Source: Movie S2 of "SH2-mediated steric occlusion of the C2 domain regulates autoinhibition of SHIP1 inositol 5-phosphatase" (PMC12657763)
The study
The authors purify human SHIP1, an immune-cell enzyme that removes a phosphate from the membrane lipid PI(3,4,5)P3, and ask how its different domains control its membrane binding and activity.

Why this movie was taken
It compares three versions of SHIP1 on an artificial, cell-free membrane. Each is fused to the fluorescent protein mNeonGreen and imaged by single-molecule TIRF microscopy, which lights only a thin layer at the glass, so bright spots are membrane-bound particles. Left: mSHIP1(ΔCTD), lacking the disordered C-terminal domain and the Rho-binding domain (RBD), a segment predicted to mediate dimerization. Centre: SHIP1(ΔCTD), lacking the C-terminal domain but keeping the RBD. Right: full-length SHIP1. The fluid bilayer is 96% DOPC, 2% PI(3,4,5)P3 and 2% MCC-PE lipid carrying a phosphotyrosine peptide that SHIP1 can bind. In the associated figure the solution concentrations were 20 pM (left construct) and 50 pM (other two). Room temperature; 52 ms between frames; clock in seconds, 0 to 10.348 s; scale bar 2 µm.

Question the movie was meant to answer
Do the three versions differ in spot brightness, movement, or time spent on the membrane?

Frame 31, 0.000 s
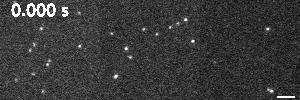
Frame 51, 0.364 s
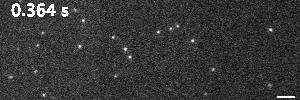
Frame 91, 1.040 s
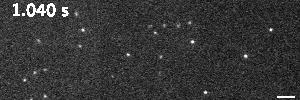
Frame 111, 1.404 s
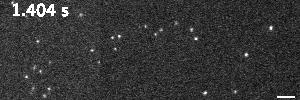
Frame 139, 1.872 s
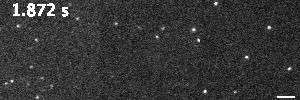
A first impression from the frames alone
The slowing seen with the RBD does not follow the fraction of bright particles. From the notes: 11 of 23 full-length but only 10 of 62 SHIP1(ΔCTD) particles start at the bright level, yet their squared displacement per frame is the same, and two to three times below mSHIP1(ΔCTD). If only visible dimers were slow, mostly dim SHIP1(ΔCTD) should move more like mSHIP1(ΔCTD). Inference: the RBD may add membrane or peptide grip in a monomer, or many dim RBD-containing particles are dimers with a dark partner. The dark-partner idea is strained if every SHIP1(ΔCTD) particle is a dimer: the bright fraction would then need under a third of subunits to be fluorescent.

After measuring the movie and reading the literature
Dim SHIP1 spots with the RBD move slowly
In this one movie, single-brightness spots of a dimer-capable SHIP1 fragment move more slowly than the version without the dimerization segment; dimers with a dark or bleached tag and longer-staying dimers probably account for much of this, but a direct check found somewhat more slow spots than the published dimer fraction predicts.

SHIP1 lacking its C-terminal tail but keeping the Rho-binding domain (RBD) seldom shows two fluorophores, yet moves more slowly than the version without the RBD. Can dimers account for it?

A test of the ordinary answer came out partly against it. The paper's dimer figures imply that about 15% of dim SHIP1(ΔCTD) binding events hide a dark partner, rising to 28% among tracks of eight or more frames. I found 13 of 24 slow there, more than a simulated mixture gives (p=0.018; median p=0.0008). With short tracks included the excess is not significant (15 of 35, p=0.10). The decisive tests, a dimer-breaking mutant or mass photometry, cannot be run from one movie.

What is seen: 10 of 66 SHIP1(ΔCTD), 14 of 36 full-length and 1 of 68 mSHIP1(ΔCTD) tracks begin bright. Equal mobility of the first two is not confirmed here: mean squared step differs 1.8-fold (1.3-2.5). Counting particles once, 35 dim SHIP1(ΔCTD) tracks are slower than 48 mSHIP1 tracks (median 0.0155 against 0.0332 µm² per frame, p=0.005), whatever the linking settings. Slowing is therefore not confined to visible dimers, though 10 of the 35 still exceed the mSHIP1 median.

What is inferred: single-level slow dimers exist in full-length SHIP1, since 10 of 10 particles that lost one brightness level stayed below half the mSHIP1 median. In SHIP1(ΔCTD) only two such drops were found and one particle sped up, so this does not carry over securely. Dimers also stay longer and contribute more steps: by my calculation from the published fits, long dwellers are 26% and 51% of events but about 64% and 85% of frames, which nearly reconciles the published pooled mobilities. Fig. 6I has a long-step tail above its fit, as fast monomers would give, read by eye.

Also against a clean mixture: one broad population fits tracks of at least 4, 6 or 8 frames better, and track length does not correlate with mobility. A slowed RBD-containing monomer, more dimers than the paper estimates, and differences between the single fields all remain open. I put hidden dimers at 60%.

The paper reports unequal dimer fractions, slowing, equilibrium and dark tags, and Fig. 6H-I show the apparent mismatch. It does not split steps by brightness. The nearest other opened paper, on PIP5K (PMC9470164), already shows dark partners slowing single-label particles. What is new is a small measurement in one movie, not a mechanism.

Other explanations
1. RBD or longer linker adds membrane/peptide grip to monomers: about 22%. For: slow excess beyond the published dark-partner share in longer tracks; broad or shifted single population fits shorter tracks; fast D 0.226 against 0.429. Against: 10 of 35 dim SHIP1(ΔCTD) tracks exceed the mSHIP1 median, up to 0.125; the deficit of fast tracks is not significant (p 0.11-0.17); Fig. 6I tail. Not excluded.
2. More dimers than the paper estimates (e.g. visible dimers undercounted, tags bleached before tracking, mNG maturation below 75%): would also produce the slow excess, counted inside the 60%. For: mSHIP1/FL logic above; against: only 2 two-to-one drops seen in SHIP1(ΔCTD). Untested.
3. Every SHIP1(ΔCTD) particle a dimer, mostly dark: under 5%. A visible two-dye share p/(2-p) of 10/62 needs p about 0.28; the paper gives about 75% maturation and rejects it.
4. Bilayer or field differences, stuck particles: about 13%. Near-immobile spots occur in all three panels and one field per construct cannot exclude this, though published replicates show the pooled slowing. Linking settings do not matter.
5. Long bright tracks dominating the pool: rejected; bright-start particles give 13% of SHIP1(ΔCTD) steps.

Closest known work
PMC12657763 (source, opened): same pooled slowing, unequal dimer share and dark-tag explanation; no brightness-split mobility.
PMC9470164 (nearest other paper, opened by keyword): same laboratory; mNG PIP4KB dimers 0.04 µm²/s against 0.15-0.18 for PIP5K, and dark partner protein slows labelled PIP5KB unless the dimer interface is broken (D51R). Same principle of 'single-label but slow because the partner is dark'; different protein, and it has the mutant control SHIP1 lacks.
PMC10448276 (opened by keyword): earlier SHIP1 paper; the keyword passages had no dimer-resolved mobility; not read in full.
Seen only as search listings: PMC7018998 (ErbB3 stoichiometry with mobility), PMC9858377 (labelling yield), PMC8490153 (mass photometry on bilayers).
Left as new: only the brightness-split mobility for SHIP1, from one movie.

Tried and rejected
Bright-track dominance (13% of steps); linking distance 5-9 px, gap 0-2; minimum length 4-12; very faint (<600) and edge tracks excluded; noise-corrected diffusion kept the order. My first reading, that published dark-partner dimers plus dwell weighting suffice, was narrowed after a check. The rise of fitted slow share with minimum length (0.24 to 0.70) has very wide intervals and no supporting length-mobility correlation, so it is not used as evidence. Absolute D in the movie (0.142, 0.083, 0.047) is about half the published mean, cause unknown, so ratios only.

